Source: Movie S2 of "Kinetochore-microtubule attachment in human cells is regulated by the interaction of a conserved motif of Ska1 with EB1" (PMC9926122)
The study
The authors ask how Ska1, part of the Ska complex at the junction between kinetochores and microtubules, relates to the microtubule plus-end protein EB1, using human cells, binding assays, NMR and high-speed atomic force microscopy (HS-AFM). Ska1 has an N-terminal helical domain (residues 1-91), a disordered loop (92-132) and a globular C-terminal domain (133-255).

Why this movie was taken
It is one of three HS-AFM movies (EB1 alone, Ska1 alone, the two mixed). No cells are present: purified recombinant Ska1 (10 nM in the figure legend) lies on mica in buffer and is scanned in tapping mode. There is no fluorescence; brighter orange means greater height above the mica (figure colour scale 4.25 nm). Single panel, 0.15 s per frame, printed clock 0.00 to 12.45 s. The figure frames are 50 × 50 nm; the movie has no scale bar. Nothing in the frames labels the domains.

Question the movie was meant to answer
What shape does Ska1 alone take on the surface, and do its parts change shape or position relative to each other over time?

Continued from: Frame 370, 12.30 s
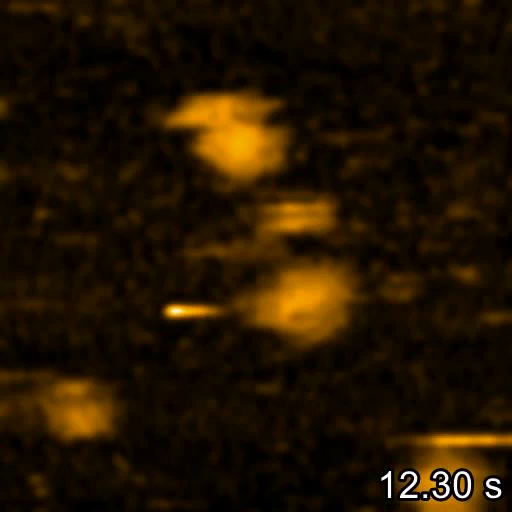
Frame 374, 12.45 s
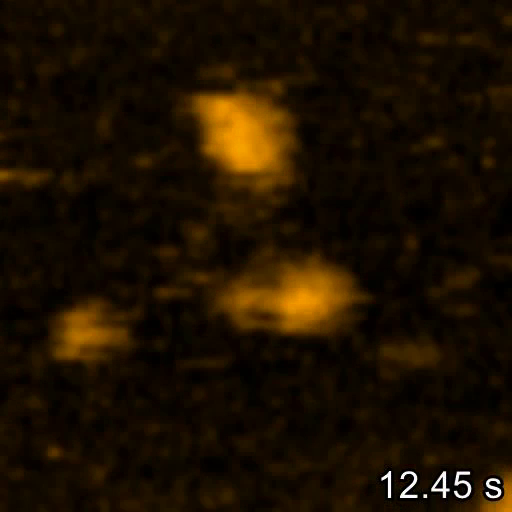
Ska1 ends the movie as an extended pair, its mobile body settling instead of swinging again. That body's offset blocks become one compact, slanted mass in 0.15 s, so the earlier break was probably motion during the scan, not lasting unfolding. The centres stay about 17-18 nm apart (assuming a 50 nm field). The banded patch in the 7-8 nm gap is gone, which argues against stably bunched loop; only faint flecks remain, and no strand can be traced.

The partner's core barely moves, but its low side lobe returns, with a slit. This recurrence suggests a part that flicks in and out, perhaps loop or loosened fold. The tall streak seen just beyond it at 12.30 s has vanished, so a captured passing molecule is also possible.

Over 12.45 s, Ska1 alone looks like two bodies on a flexible tether, repeatedly approaching and separating, with no apparent contact lasting much beyond half a second. The domains remain unassigned, and adhesion and tip forces probably shape the motion.

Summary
Ska1 alone behaves as two raised bodies on a flexible link, probably its folded ends joined by the disordered loop. Without Ska2, Ska3 or a microtubule, it is driven by thermal motion, limited by mica and perhaps pushed by the tip. One body stays nearly put, moving about 0.4 nm per scan (scan drift may explain its slow shift); its partner moves about 2 nm per scan, swinging around it. The bodies lie apart at 0.00 s, draw close briefly at 0.15 and 0.45 s and again by 2.40 s, and stretch apart at 4.65 s. A thin strand joins them most clearly at 4.95 s. They touch for single scans at 7.20, 7.50 and 9.45 s. The mobile body swings beside its partner at 10.20 s, stays in apparent contact through 10.65 s, is back above it by 10.95 s, and the pair ends extended at 12.45 s. In cells, such a link could let the microtubule-binding domain search while the rest of the Ska complex stays at the kinetochore.

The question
Partly answered. On mica, Ska1 looks like an elongated two-part particle (0.00, 7.95, 12.45 s) whose parts clearly change relative position. If the field is 50 nm wide, their centres range from about 8.5 nm (9.45 s) to 19 nm (4.65 s), averaging 14 nm, and their direction spans about 110° in all (10.35 to 12.30 s), with roughly 60° in one step (10.05 to 10.20 s). A tether is supported by repeated returns and by low material in the gap: in 37 of 52 scans with an open gap it exceeds what the same body would show if placed elsewhere around its partner. Gaps of up to 9 nm suit 41 disordered residues, expected to average about 8 nm on mica [PMC9776203]. The clear gap is particular to this movie: the particle is in separate pieces in most scans here, but seldom in the movies of EB1 alone or the mixture, though each shows one particle. Shape change within each body is less certain, because motion during a scan, tip pushing and passing molecules can distort outlines. One particle cannot identify the domains or exclude a dimer or neighbouring molecules, although purified Ska1 elsewhere was mostly monomeric [PMC4894954].

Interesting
First, one body anchors while the other roams. The asymmetry is clear, its cause unknown. The winged-helix domain may anchor, since its basic, microtubule-binding surface [PMC3923297] could stick to negatively charged mica. Against that, the mobile body is slightly taller with nearly twice the footprint, yet the winged helix is the larger domain; blur and loose packing could reconcile the two. Imaging truncations, a tagged end and differently charged surfaces, over many particles, would test this.

Second, the mobile body repeatedly becomes a fan, triangle or V (0.90, 1.50, 4.65, 6.00, 7.65, 8.40, 8.70, 9.90 s), then recovers within a frame or two. Helices lacking Ska2 and Ska3 might splay, but confidence is low: scan distortion may explain it, and added molecules are seldom seen joining. Faster scans at lower force, the N-terminal domain alone, and added Ska2 and Ska3 would help.

Third, the bodies meet repeatedly, mostly for one scan (7.20, 7.50, 9.45 s) and once for about half a second (10.20 to 10.65 s). Any attraction is probably weak; confidence is moderate, since tip width hides narrow gaps and mica restricts orientation. Single-molecule FRET or paramagnetic NMR in solution, with shortened or lengthened loops, could measure contact and tether reach.

